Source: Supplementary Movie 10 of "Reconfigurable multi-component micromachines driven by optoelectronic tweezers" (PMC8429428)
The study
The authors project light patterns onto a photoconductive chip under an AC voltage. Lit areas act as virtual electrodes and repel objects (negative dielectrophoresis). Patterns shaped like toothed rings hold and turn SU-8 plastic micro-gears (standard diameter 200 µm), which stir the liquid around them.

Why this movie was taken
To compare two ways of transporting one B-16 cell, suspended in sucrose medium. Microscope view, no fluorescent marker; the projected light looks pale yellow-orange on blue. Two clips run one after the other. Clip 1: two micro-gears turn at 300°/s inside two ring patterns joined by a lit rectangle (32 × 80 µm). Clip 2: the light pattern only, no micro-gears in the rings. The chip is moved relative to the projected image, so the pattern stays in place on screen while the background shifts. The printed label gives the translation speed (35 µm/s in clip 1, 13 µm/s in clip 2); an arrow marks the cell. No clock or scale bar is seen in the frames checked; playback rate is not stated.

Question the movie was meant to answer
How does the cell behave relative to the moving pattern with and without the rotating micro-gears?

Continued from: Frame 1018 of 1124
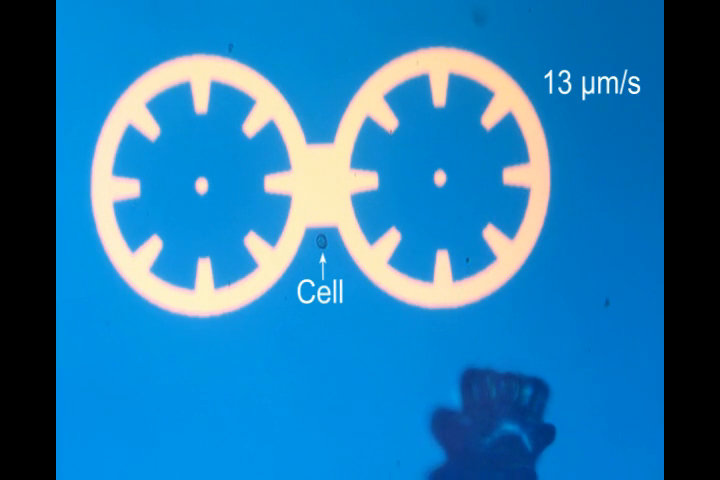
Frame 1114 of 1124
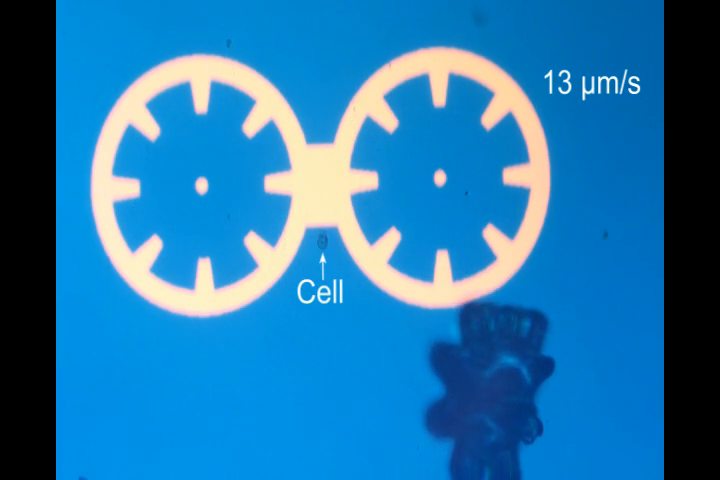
The light pattern alone is still carrying the B-16 cell, but the hold has become unsteady. While the chip moves back by about another 65 µm, the cell first edges to about 4 µm from the bridge and 1–2 µm off the midline. It then swings out to about 10 µm, returns to about 2 µm, and recovers to about 5 µm, near its earlier gap. The swing of roughly 8 µm is over half a cell length. The chip does not slow as the cell moves out, so reduced drag is an unlikely cause. The cell's outline and inner texture change during the swing, from a compact ring to a paler, grainier body, so it is probably rolling or changing height, which would alter both repulsion and drag. Its rebound from close to the light suggests a restoring push that steepens near the bridge.

The tooth-edged object, now resembling clustered micro-gears tipped on edge, just reaches the right ring without slowing. It is probably stuck or too heavy to be repelled, and it could disturb the field or flow, but nothing shows that it moved the cell. The cell has now gained roughly 260 µm on the chip, about 20 cell lengths.

Both clips therefore show a hold: at 35 µm/s with gears and at 13 µm/s without, as labelled. Neither cell has been lost, so the movie alone establishes no speed limit or mechanism.

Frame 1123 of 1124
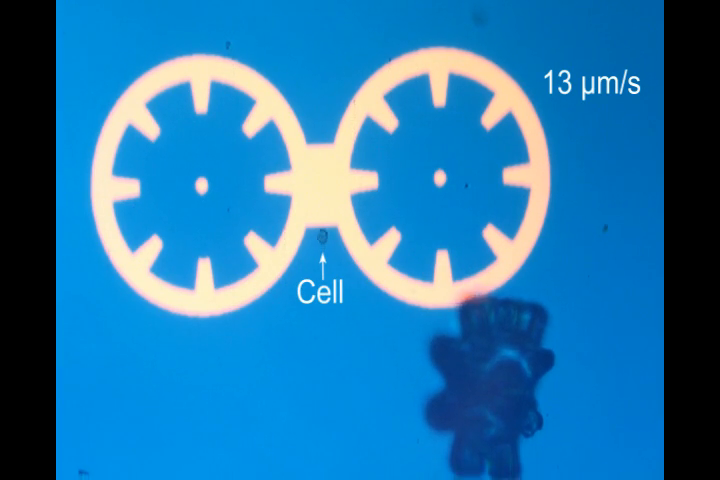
The B-16 cell slips back toward the light again while still being carried. The chip moves by about 6–7 µm, but the cell loses about 4 µm of its lead, leaving only about 2 µm between it and the bridge. It drifts back gradually and stays centred, without visibly entering the light.

The chip is now passing roughly a quarter faster than its average pace in this clip, so greater drag probably contributes. A roll or change in height may add to it, since the cell also looks darker and more compact than in its pale, grainy phase. Brief friction with the chip, or a disturbance from the nearby SU-8 cluster, remains possible.

The cell came equally close during the preceding swings and rebounded, as in a springy trap whose push steepens near the bridge edge. This slip may therefore be another such excursion, but the movie ends before showing recovery or loss. The light-only hold is looser at the end, but not failed.

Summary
A suspended B-16 cell cannot crawl, so outside forces move it. Negative dielectrophoresis probably pushes its insulating, membrane-bound body away from light, while liquid passing as the chip moves drags it back. Rotating gears add stirring. No clock is shown, so times are frame numbers.

In the 35 µm/s clip with gears, the cell kept its place ahead of the lit bridge while the chip advanced several hundred micrometres (169–517). The chip sped up about 1.7-fold over that stretch while the gears turned at a constant rate per captured step, yet the cell retreated only about 1 µm. Its gap widened by about 3 µm as travel died away (by 544), fitting relief from drag, and it then stayed parked (553). A marked gear sector showed the facing teeth sweeping toward the cell's side (469–517), so liquid is probably driven out through the notch, but no tracer showed the local flow.

In the 13 µm/s clip with light alone, a cell, not necessarily the same one, was carried about 260 µm (697–1114) while a similar round body outside the notch fell behind. It held steadily until about 1050, then swung between about 2 and 10 µm from the bridge (1061–1107). It slipped to about 2 µm at the end as the chip ran faster (1123). Neither cell was seen to be lost.

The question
The movie answers this partly. In both conditions the cell travels with the pattern, held in the dark notch just beyond the bridge. With gears it keeps a gap of roughly 10 µm, almost unchanged as the chip speeds up (169, 409, 517). Without gears it follows with a gap of about 5–7 µm (697–1018), then wanders and ends closer to the light (1061–1123). Light alone is therefore enough at the lower speed. By the labels, the gear-assisted hold is at 2.7 times that speed. Chip travel per frame is about 1.7 times the light-only value early in the first clip and 2.9 times late, if both clips play at the same rate. Because neither clip shows failure and speed changes along with the gears, the movie alone cannot show that gears raise the maximum speed, or how.

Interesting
1. The cell with gears sat farther from the bridge despite faster travel (517 versus 697). Drag balanced only by repulsion should bring it closer, so the stirring may push outward, in the sense the facing teeth sweep. In a companion movie of the same study (Supplementary Movie 11), a stationary roller carries a bead over the lit bridge and on past its end, which fits. Confidence is moderate, because cell size, height or voltage may differ, and this cell did not keep drifting outward after travel stopped (544–553), perhaps from friction with the chip. Testing the same cell at matched speeds, with gears turning, stopped and absent, plus tracer beads, would separate these.

2. The light-only cell lost its steady gap late in the clip and changed appearance as it swung out, returned and slipped (1061–1123). The outward swing came without slower chip travel, so rolling or a height change is likelier than reduced drag. Membrane damage, which would alter dielectrophoresis, or disturbance by the nearby SU-8 cluster cannot be excluded. Confidence is low. Focus stacks with a viability dye and repeated runs without the cluster would test this.

3. A faint thread or nub stayed on the bridge-facing, trailing side of the first cell from early in the clip and through the pause (249–553), while the gears made about ten turns overall. The cell may escape net spin on the midline, or be touching the chip; the nub could be a bleb or debris. Confidence is low. Membrane labelling, fast imaging and an off-centre cell would help.

